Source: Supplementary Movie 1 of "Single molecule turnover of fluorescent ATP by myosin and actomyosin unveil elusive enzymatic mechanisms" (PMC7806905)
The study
The authors use TIRF microscopy, which lights only a thin layer next to the glass, to follow a fluorescent ATP analogue on single molecules of purified rabbit fast skeletal muscle myosin, with and without actin. There are no cells in the field.

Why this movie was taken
It is the basal ATPase assay, myosin without actin. Heavy meromyosin (HMM, a two-headed myosin fragment) was put on a silanized glass surface by way of an actin filament, followed by a wash with high ATP. HMM itself is not labelled; the grey signal is Alexa647-ATP (or the labelled nucleotide left after its turnover), supplied at nanomolar concentration. The two panels appear to show the same field; the right one adds a yellow dashed line marking the original position of the actin filament. Exposure 50 ms, about 19 frames per second, about 15 min in all, sped up about 5 times; the printed clock is in seconds. Scale bar 5 µm.

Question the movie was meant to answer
Where on the surface does the fluorescent nucleotide signal appear, how long does each signal last, and how do the positions relate to the dashed line?

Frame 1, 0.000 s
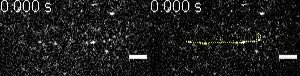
Single heavy meromyosin (HMM) molecules sit on the glass, each with two motor heads that can bind and split ATP. An actin filament delivered them in a row, and the high-ATP wash should then have weakened their grip on actin and released the filament, leaving the myosin behind to work alone. In muscle myosin without actin, ATP binds and is hydrolysed quickly, but the products ADP and phosphate leave slowly. Phosphate release limits the cycle, typically to about one turnover per ten to twenty seconds at room temperature. A head holding Alexa647-nucleotide should therefore shine as a fixed spot from binding until release, unless the dye bleaches first, while free nucleotide diffuses too fast to form one. The experiment times these dwells one by one.

At the start, a few sites already hold nucleotide: several spots fall on or close to the roughly 20 µm former actin track, most clearly toward its hooked end, as expected if HMM stayed where actin placed it. Most of the track is dark, probably because heads wait long for nanomolar ATP, although inactive or sparse HMM would look similar. Bright spots also lie well off the track, so nucleotide probably sticks to bare surface or to stray HMM. One 50 ms exposure cannot separate turnover from sticking, and the faint speckle is mostly noise.

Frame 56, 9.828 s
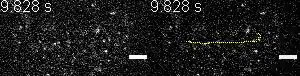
Single HMM heads along the former actin track are probably holding labelled nucleotide through slow basal turnovers, then emptying one by one. Over the first 4 s about eight sites carry signal, more than one exposure shows: the tip, two neighbours a quarter of the way along, one near mid-track, one near two-thirds, a bright one at three-quarters, and two close to the hook. The two-thirds site empties by about 6 s and the three-quarters site by about 10 s; the others stay lit, the tip more weakly. All were already occupied at the start, so these are minimum dwells. Seconds-long occupancy fits a head waiting for phosphate release. Blinking would also darken a spot; bleaching is less likely, since a closely related assay puts it near 0.004 per second (PMC11615843).

Off the track, spots about 2.5 and 3.5 µm from the line, and others beyond the hook, stay lit for the whole 10 s. Stuck nucleotide or stray HMM can therefore last as long, so duration alone does not identify turnover. Repeated binding at the same track positions would be stronger evidence, and no emptied site has clearly refilled yet.

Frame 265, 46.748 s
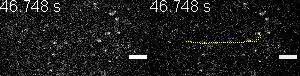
Two HMM molecules a quarter of the way from the unhooked end probably hold labelled nucleotide through most of this interval, while others along the track fill and empty around them. These neighbours, lit since the start and about 0.85 µm apart, stay lit together until about 45 s, when only the one nearer the unhooked end remains. They are too far apart to be the two heads of one HMM, so they are probably separate molecules. More than 40 s is longer than one typical turnover, so slow or successive turnovers are both possible.

Further along, two mid-track sites about 1.4 µm apart are lit together from roughly 22 to 38 s, and the two-thirds region from about 28 to 44 s, so several sites fall into line. The tip site fades by 18 s and returns in place at 21 to 26 s and 33 to 46 s, the first candidate for refilling, though dye blinking would look alike. On the hook, the lower site, lit since the start, darkens near 45 s, while the upper one lights from about 37 s.

Off the track, the spot 2.5 µm from the line lasts throughout and another about 4 µm beyond the hook only from 37 to 41 s, so nonspecific binding spans similar durations.

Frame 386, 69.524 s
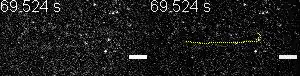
Individual HMM molecules along the former actin track probably keep binding and releasing labelled nucleotide independently of one another. The remaining quarter-way molecule keeps its signal until about 63 s, dimming briefly near 52 s, and is then dark, so both members of that pair are empty by 64 s. A dip of a few seconds in a site that never fully empties is more likely dye fluctuation than release and rebinding, so it does not count as refilling.

Nearer the hook, three sites roughly 2 µm apart light at different times: one until about 50 s, the next from about 56 to 68 s, and a faint third at 69.5 s. With actin gone, this is probably chance binding by separate molecules rather than one moving. On the hook, the upper site fades after about 54 s, while the lower one, mostly dim or dark from 46 s, is lit again from about 62 s, a better refilling candidate.

The most persistent bright signal lies about 2.5 µm off the track and stays in place for all 23 s, as it has since the start. A weaker spot about 5 µm beyond the unhooked end has also been lit since the first seconds. Stuck nucleotide or stray HMM could explain them, so dwell time still cannot identify turnover.

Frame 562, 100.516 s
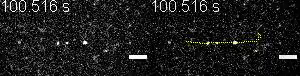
Several HMM molecules along the former actin track probably now hold labelled nucleotide at once, and at 100.5 s the three brightest signals all lie on that line. About two-thirds of the way toward the hook, a site faint at 69.5 s stays lit for 30 s, then brightens about 1.8-fold near 97 s. Its centre shifts almost 0.2 µm toward the unhooked end as it brightens, which favours a second HMM binding beside it: the partner head of the same molecule, a few tens of nanometres away, could not move the centre so far. Thirty seconds could be one slow turnover or overlapping ones.

In the quarter-way region, the hookward member of the pair relights at about 71 s, some 25 s after it emptied, and stays lit to the end of the interval with brief dimming near 84 s. Refilling of a known position is good evidence for a reusable myosin site. About 2.5 µm further along, another site appears by 95 s and is clear by 100.5 s.

Off the track, the old spot 2.5 µm from the line remains, and so does the one about 5 µm beyond the unhooked end, lit almost without a break since the first seconds. Lasting signal alone therefore still does not identify turnover.

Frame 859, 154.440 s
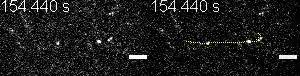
HMM molecules along the hook-side half of the former actin track probably take up and lose labelled nucleotide in turn. The two-thirds site, bright at 100.5 s, is dark by about 108 s after some 38 s. A neighbour 1 µm closer to the hook lights at about 123 s and is still occupied at the end, despite a gap of about 3 s near 143 s that could be blinking or rebinding. Some 3 µm further on, a site is faint from 126 to 138 s, then relights brightly from about 145 s with a second one 0.8 µm back, making this the brightest signal at 154.4 s. Because these sites overlap in time, one molecule moving hookward is unlikely. On the hook, the lower site is lit from 108 to 129 s, dark for some 15 s and lit again from 146 s, another refilling candidate.

The quarter-way site stays lit throughout, now for more than 80 s, while its neighbour 2.5 µm hookward empties near 134 s after about 40 s. The longer occupancy suggests overlapping turnovers, a slow state or stuck nucleotide.

Off the track, the spot 2.5 µm from the line finally disappears near 138 s after almost unbroken light, through release or bleaching. One about 9 µm beyond the hook stays lit, as it has since the start.

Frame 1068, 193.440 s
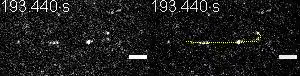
HMM molecules along the former actin track probably go on turning over nucleotide one at a time, and more of the unhooked half is now occupied. The long-lit quarter-way site stays visible, a second about 2 µm toward the unhooked end joins it from about 166 s, and from 184 s the site between them relights, dark since about 63 s. This short row along the line suggests a cluster of separate molecules left by actin, one of which has refilled after two minutes.

On the hook-side half, the pair brightest at 154.4 s is dark by about 163 s, as if its nucleotides were released or bleached. Another site 0.7 µm closer to the hook then lights, becoming bright from 177 to 193 s. The site just hookward of two-thirds stays lit throughout, dims near 174 s and ends brightest, joined by a neighbour 0.8 µm hookward. Over 60 s of almost unbroken light there suggests overlapping turnovers or a slow state rather than one typical cycle. On the hook, the upper site is lit from 157 to about 170 s and again from 187 s, a refilling candidate, while the lower stays lit.

Off the track, the spot 5 µm beyond the unhooked end is still lit, so long occupancy again does not prove turnover.

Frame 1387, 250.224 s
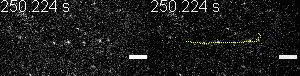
HMM molecules along most of the former actin track now seem to share the work, with some seven or eight sites holding labelled nucleotide at a time, each probably on its own slow cycle. In the quarter-way row, the two outer sites empty by about 200 s while the middle one stays lit; the hookward one returns from 212 to 229 s, a refilling candidate. The bright site just hookward of two-thirds dims at about 230 s, as if one of several overlapping nucleotides had left or bleached, and empties near 249 s; at 250.2 s signal lies about 1.4 µm back instead. A mid-track site appears at about 222 s, brightens, and is dark at 250.2 s. Its neighbour about 1.4 µm back is lit from 199 to 233 s and again by 247 s, with signal about 0.5 µm beside it between, so close molecules may be taking turns. Other sites hold position, so a walking molecule is not needed.

On the hook, the upper site remains lit until about 236 s, some 50 s in all, and then empties.

Off the track, several bright spots are brief, suggesting sticking. One nearly 4 µm away, however, is lit for about 5 s near 214 s and again from 245 s, so recurrence still cannot prove turnover.

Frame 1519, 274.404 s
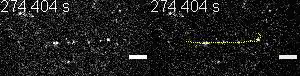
Seven to nine HMM sites along the former actin track now hold labelled nucleotide at once, probably because slow, independent turnovers happen to overlap. Lit sites trace the line most fully from 266.4 s onward, from the quarter-way region to the hook, which is hard to explain by random sticking alone.

The quarter-way pair first resolved at the start is back with about the same spacing: one site has been lit since about 184 s, its partner joins by 253.8 s, and both stay. Two separate molecules rebinding fits best. About 3 µm further, one site stays lit though weak near 255 s, and its neighbour 1.4 µm hookward, dark for only about 5 s around 251 s, relights; so short a gap could be a new nucleotide or a blinking dye. The site just hookward of two-thirds refills at about 264 s after some 15 s of darkness.

On the hook, the lower site brightens by 253.8 s and stays lit for at least 20 s, while the upper one shows only from about 265 to 272 s. Dwells this unequal suit random release, though bleaching or blinking could shorten some.

Off the track, most spots are brief, but one far beyond the unhooked end lasts about 8 s.

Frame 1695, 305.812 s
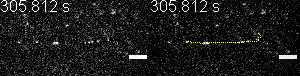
Single HMM molecules along the former actin track probably keep emptying and rebinding nucleotide out of step with one another. Of two sites about 1.4 µm apart near mid-track, both lit until 284.5 s, the one nearer the unhooked end is dark by 289.4 s, while its partner lasts to about 297 s. Such staggered loss suits independent product release, with bleaching the alternative.

The site just hookward of two-thirds stays lit, a neighbour joins it from about 294 s, and by 305.8 s three sites are resolved about 1 µm apart. They are probably several HMM molecules that earlier took turns or blurred together. The unhooked tip lights from about 289 s and stays lit, so for a few seconds around 296 s ten or more sites hold nucleotide, the fullest occupancy so far.

The quarter-way pair has now been lit together for about 50 s, and one member for about 120 s without a break. That is too long for one typical turnover: overlapping turnovers, an unusually slow myosin state or stuck nucleotide remain possible.

Off the track, the site 5 µm beyond the unhooked end is still lit after some 300 s, with weak spells but no lasting gap. It lies nearly in line with the track, so stray HMM is as plausible there as stuck dye.

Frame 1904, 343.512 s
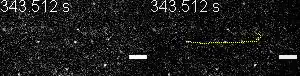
Most HMM sites along the former actin track empty over this interval, so the row falls from about eight lit sites to three or four, perhaps because independent slow turnovers happened to end with few new bindings. The quarter-way pair is bright to about 320 s; one member empties near 327 s after some 73 s and the other near 333 s after almost 150 s. Release after overlapping turnovers, an unusually slow state, or bleaching of stuck dye would all fit; permanent fluorescence is now excluded.

Around two-thirds of the way along, HMM sites still take turns: the two outer ones of the three empty near 317 s and the middle one by about 335 s. The tip site stays lit throughout and seems to brighten from about 331 s because a neighbour some 0.6 µm hookward lights beside it, probably a second HMM rather than a refilling. A mid-track site lights from about 337 s, so some myosin remains active.

Off the track, the spot 5 µm beyond the unhooked end finally goes dark near 320 s after more than 300 s, while two others hold for at least 15 and 25 s. Detection has therefore not failed, but dwell alone remains ambiguous.

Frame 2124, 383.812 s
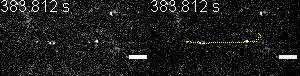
HMM molecules along the former actin track bind nucleotide again after the lull, so that emptying was probably a chance gap between turnovers rather than loss of active myosin. The hook-side half fills first: by about 348 s four sites within 4 µm are lit. The two-thirds site and the one about 1.8 µm hookward of it stay lit from about 345 to 373 s. Such dwells suit slow basal turnover, with bleaching the alternative. A site closer to the hook is lit to about 362 s, dark, and lit again from 377 s, a refilling candidate, while its neighbour 0.8 µm back lights from 376 s and becomes the brightest on the track by 383.8 s. The tip is dark from about 361 to 368 s and then lit again.

The quarter-way region relights from about 360 s, but at a site over 1 µm nearer the unhooked end than the earlier pair, one also lit near 170 to 200 s. By 377 s the nearer member of the old pair joins it, so the two now resolved are 1.1 to 1.2 µm apart. At least three HMM molecules therefore probably lie here, and refilling of fixed positions weakens permanently stuck dye as an explanation.

Off the track, the spot about 9 µm beyond the hook fades near 377 s after being lit since the start.

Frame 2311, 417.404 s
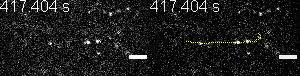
HMM molecules on the hook-side half of the former actin track probably keep turning over nucleotide while those on the unhooked half empty, a shift that chance alone could give among independent enzymes. The bright hook-side site stays lit throughout, and a partner about 0.8 µm hookward joins by 388.5 s and stays to the end. That spacing means two molecules, not two heads. Near two-thirds of the way along, two close sites are resolved from about 392 to 408 s; the hookward one then empties, its neighbour brightens from about 411 s and a third site 1 µm further back lights from 413 s. This is more likely neighbours taking turns than movement without actin.

On the unhooked half, the tip is dark by 399.8 s and a mid-track site shows only from about 389 to 403 s. In the quarter-way region a third molecule flickers from 392 s, but after about 408 s only the site nearest the unhooked end remains, still bright. Staggered product release fits; bleaching remains possible.

Off the track, a spot 3 µm from the line lights at about 411 s and stays, and several recur beyond the hook, so sticking or stray HMM continues.

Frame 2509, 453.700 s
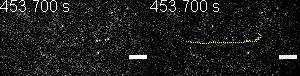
HMM molecules nearest the hook now probably do most of the visible nucleotide binding. The unhooked half empties when its last quarter-way site goes dark at about 419 s and stays dark until a neighbouring position 2 µm hookward relights weakly at about 451 s; just past mid-track, one site is lit only from about 429 to 441 s. On the hook, the upper site lights at about 421 s and remains lit to about 452 s. The lower one, about 1.6 µm away, joins by 440 s and is still visible at 453.7 s after its partner fades. Their overlap argues against one molecule moving, and a 30 s dwell is plausible for one slow turnover ended by product release or bleaching.

The hook-side pair about 0.8 µm apart is resolved again at 440.5 s and dims by the end. Its stronger member has been lit for about 78 s without a break, so overlapping turnovers or stuck nucleotide remain possible. The site just hookward of two-thirds empties by about 453 s.

Off the track, a spot just beyond the hook lasts about 16 s, and the one 3 µm from the line stays lit throughout, some 45 s in all, so duration remains ambiguous.

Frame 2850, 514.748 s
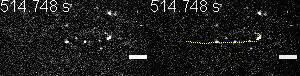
HMM molecules on the unhooked half of the former actin track probably bind nucleotide again. The quarter-way region refills first: the hookward member of the old pair is clear from about 453 to 472 s, a dwell that suits one slow turnover. A site about 40% of the way along lights at about 469 s and stays lit, weakening to about half near 500 s before recovering, which could be one nucleotide leaving while another binds, or dye fluctuation. Around two-thirds, one site is lit from 486 to 495 s and its neighbour from about 507 s.

The stronger member of the 0.8 µm hook-side pair stays lit until about 505 s, almost 130 s in all, then empties. Its partner, dark from about 460 s, relights near 482 s and remains. Permanent fluorescence is therefore excluded for the stronger one; overlapping turnovers, a very slow state or stuck dye that finally bleached would all fit.

On the hook, the lower site is dark from about 460 to 472 s, then returns. The sharp brightening from 507 s comes from a separate site about 0.9 µm further up the hook, so a neighbouring molecule is binding there rather than a partner head.

Off the track, two sites roughly 6 µm beyond the hook remain lit, and a faint spot about 1 µm from the mid-track line persists, so sticking or stray HMM remains possible.

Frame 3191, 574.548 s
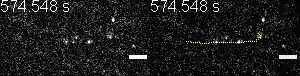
HMM molecules on both halves of the former actin track probably bind nucleotide now, and the quarter-way region refills after about 40 s of darkness. Its hookward site lights at about 515 s and stays lit, apart from a short gap near 531 s, until about 573 s. Waits of this order are expected when nucleotide is only nanomolar, and return to the same position favours a reusable myosin site, although fresh sticking nearby is possible. The site 40% of the way along stays lit throughout, joined until about 542 s by signal some 0.5 µm hookward; over 100 s is too long for one typical turnover, so overlapping turnovers or stuck dye remain possible.

Near two-thirds of the way along, two sites about 1 µm apart are lit together to about 522 s, after which the hookward one, lit since about 507 s, dominates. Neighbouring molecules explain this better than movement. Closer to the hook, the remaining partner empties near 531 s. On the hook, up to three separate sites are lit together from about 530 to 549 s; the upper one empties first, the lower by about 563 s and the middle one later, as expected of independent release.

Off the track, a site roughly 4 µm beyond the hook lights at about 517 s and stays lit to the end, ending brightest, so such long signals are not specific to the track.

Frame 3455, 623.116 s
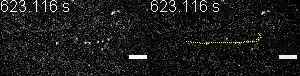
Several HMM molecules along the former actin track probably release their nucleotide as others bind, so the lit sites change while the track stays in use. The site 40% of the way along, lit since about 469 s, lasts to about 602 s. After some 133 s without a break, overlapping turnovers, a very slow state or stuck dye that finally bleached remain possible. Its neighbour 2 µm hookward is lit from the start of the interval and empties near 622 s after almost 50 s, while a third, a little over 1 µm further on, is lit only from 580 to about 596 s.

The quarter-way region relights at about 602 s, some 30 s after it emptied, and holds signal to the end, further supporting a reusable binding site. The two-thirds region stays occupied by neighbours about 1 µm apart, and closer to the hook two sites just over 1 µm apart are both lit from about 612 s, probably neighbouring HMM molecules refilling. On the hook, the upper site lights only from about 597 to 604 s, but the lower one relights at about 617 s and stays.

Off the track, the site 4 µm beyond the hook empties near 620 s after about 100 s, while another 2 µm farther out remains lit, so sticking or stray HMM continues.

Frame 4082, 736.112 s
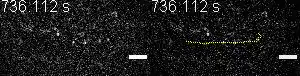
HMM molecules on the hook-side half of the former actin track probably keep emptying and refilling out of step. The quarter-way site stays lit to about 689 s, almost 90 s in all, then shows only weaker spells at 700 to 710 s and 721 to 741 s. A mid-track site is lit from about 629 to 697 s. In the two-thirds region two sites about 1 µm apart take turns: the hookward one is dark from 632 to 648 s, relights and is brightest from about 677 to 696 s, while its neighbour stays dimly lit to about 680 s and returns from 696 s. Signal never leaves the region, but this is repeated binding by neighbouring molecules rather than one long dwell.

Closer to the hook, three signals spaced just over 1 µm apart are bright together at 641.0 s. Two close positions empty near 693 and 708 s, but one between them and the hook's lower site stay lit, weaker, to the end. More than 110 s there suggests overlapping turnovers, a slow state or stuck nucleotide.

Off the track, two places about 4 µm beyond the hook and 0.9 µm apart light in turn, from 674 to 707 s and 703 to 718 s; the second was lit before, so it too is reusable, perhaps through stray HMM. A spot about 2.5 µm from the quarter-way region, lit from about 713 s, ends brightest, so brightness does not identify turnover either.

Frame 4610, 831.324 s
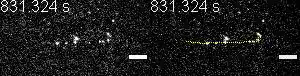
HMM molecules along most of the former actin track probably still bind nucleotide late in the recording. Mid-track, close sites take turns, lit until about 744 s, from about 750 to 780 s and again from about 792 to 818 s. The quarter-way site, dark from about 742 s, relights near 765 s and is bright from about 800 s. Recovery after a gap of some 20 s favours surviving myosin waiting for nanomolar nucleotide, although fresh sticking is possible.

Near the hook, one site stays lit throughout, and a partner about 0.7 µm hookward is resolved from about 766 to 777 s. On the hook, the lower site stays lit, now for over 200 s with no gap longer than a few seconds; a middle site joins it from 750 to 778 s and the upper one from about 805 s. Fixed, recurring positions suggest reusable molecules, but such unbroken light could be overlapping turnovers or stuck nucleotide.

The brightest final signal joins mid-track signal to a spot about 1 µm off the line. That spot has been faintly lit since about 450 s and brightens from about 815 s, so stuck nucleotide or stray HMM is likely there. Beyond the hook, the 6 µm site stays lit to about 785 s and the 4 µm site relights near 800 s, so recurrence remains nonspecific.

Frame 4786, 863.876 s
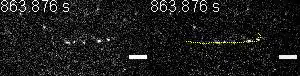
HMM molecules along the former actin track probably still bind and lose nucleotide out of step after more than 14 min, so some myosin remains active. The quarter-way site, lit since about 765 s, stays lit to about 856 s and is then dark. About 90 s is long for one typical turnover, so successive bindings, a slower myosin state or stuck dye that bleached are all possible. Its neighbour about 2.6 µm hookward, lit briefly around 821 to 834 s, relights at about 853 s and brightens: another refilling candidate.

The bright mid-track signal weakens by 842.7 s. Its partner 1 µm off the line dims, recovers near 850 s and goes dark after about 857 s, ending roughly 400 s of nearly constant light at one place, far beyond any typical turnover. Toward the hook, one site remains lit and ends brightest, perhaps through added nucleotide beside it. On the hook, the upper site empties near 846 s after about 40 s, while a middle site joins the lower, which is still lit.

Off the track, the spot 4 µm beyond the hook vanishes near 841 s and another appears 4 µm from the line. Recurrence along the track therefore supports myosin turnover, but no single dwell proves it.

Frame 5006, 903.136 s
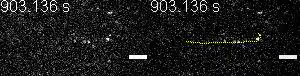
HMM molecules on the hook-side half of the former actin track probably hold most of the labelled nucleotide at 15 min, while mid-track molecules lose theirs. The bright site 40% of the way along weakens by 877.3 s and is dark from about 884 s, consistent with release after a slow turnover or with bleaching. A site 2 µm hookward flickers until about 890 s, so its dim moments need not be refilling.

Near two-thirds, one site is lit to about 892 s, some 30 s in all, a fair match to a slow turnover. Signal then moves about 0.4 µm hookward, probably a neighbouring molecule binding as the first empties, and near the end a site 1 µm further on joins. Closer to the hook, a site lit since about 617 s empties near 887 s: some 270 s without a clear gap, so overlapping turnovers, a very slow state or stuck dye are all possible, but permanent fluorescence is excluded. The hook's lower site, lit equally long, stays lit, with weak signal about 0.9 µm up the hook at the end. The quarter-way site relights near 896 s after 40 s of darkness, so myosin there has not been lost.

Off the track, a spot about 6 µm beyond the hook lights near 885 s and persists, so nonspecific binding still overlaps turnover in duration.

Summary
Heavy meromyosin (HMM) molecules left along a former actin track each bind ATP, split it quickly and, without actin, release the products slowly. A head holding labelled nucleotide should thus show as a fixed spot until release or bleaching, while free nucleotide blurs.

Lit sites changed throughout the 15 min, but the track stayed in use. About twenty positions lit at some time, usually four to nine at once: about eight in the first seconds, two or three near 65 s, about ten near 295 s, three or four near 340 s and eight or more again by 370 s, so the lulls were probably chance. The quarter-way region emptied and refilled many times, with dark gaps of about 20 to 45 s late on. After about 420 s activity leaned toward the hook, and several sites were still lit at 903.1 s. Neighbours filled and emptied out of step at fixed positions, as expected of independent enzymes waiting for nanomolar ATP. Signal also came and went off the track, probably from sticking or stray HMM.

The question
Partly answered. The narrow strip along the dashed line, about 4% of the field, holds some 44% of all detected signal, roughly twenty times the density elsewhere. Spots off the line occur throughout: at 574.5 s one about 4 µm beyond the hook is the brightest in view. Averaged over about 5 s, lit periods have a median near 18 s on the track and 16 s off it, so duration does not tell turnover from sticking. Many track periods of 10 to 50 s fit slow basal turnover, but some run 90 to 290 s. Shorter dwells are missed, and successive nucleotides at one place merge. Brief dimming is common without true emptying. Bleaching probably ends few of the shorter dwells, being reported near 0.004 per second in a closely related assay (PMC11615843). Position plus repeated filling supports turnover by myosin; no single dwell proves it.

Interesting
First, some track sites stayed lit far longer than a typical turnover: 40% of the way along from 469 to 602 s, one near the hook from 617 to 887 s, and the hook's lower site from 617 s to the end. This could be overlapping turnovers by close molecules, a very slow myosin state or stuck dye; I am unsure which. Varying laser power and chasing with unlabelled ATP would help separate them.

Second, a few off-track places were lit just as long: 5 µm beyond the unhooked end to about 320 s, 9 µm beyond the hook to about 377 s, and 1 µm off mid-track from about 450 to 857 s. Others refilled, including one about 4 µm beyond the hook. Stray HMM or sticky surface patches could explain both. Surfaces without HMM, labelled HMM and excess unlabelled ATP would test this.

Third, some positions went quiet while neighbours kept working. Two of three quarter-way positions, busy before about 420 s, showed almost no clear signal afterward, whereas the third kept refilling. In related work, fast skeletal myosin bound Alexa647-ATP at about 0.0028 per nM per second (PMC11615843), so waits of a minute or so are ordinary at a few nM, but these silences lasted several minutes. Loss or inactivation of those molecules is a guess. If long waiting explains them instead, raising labelled ATP should revive them.

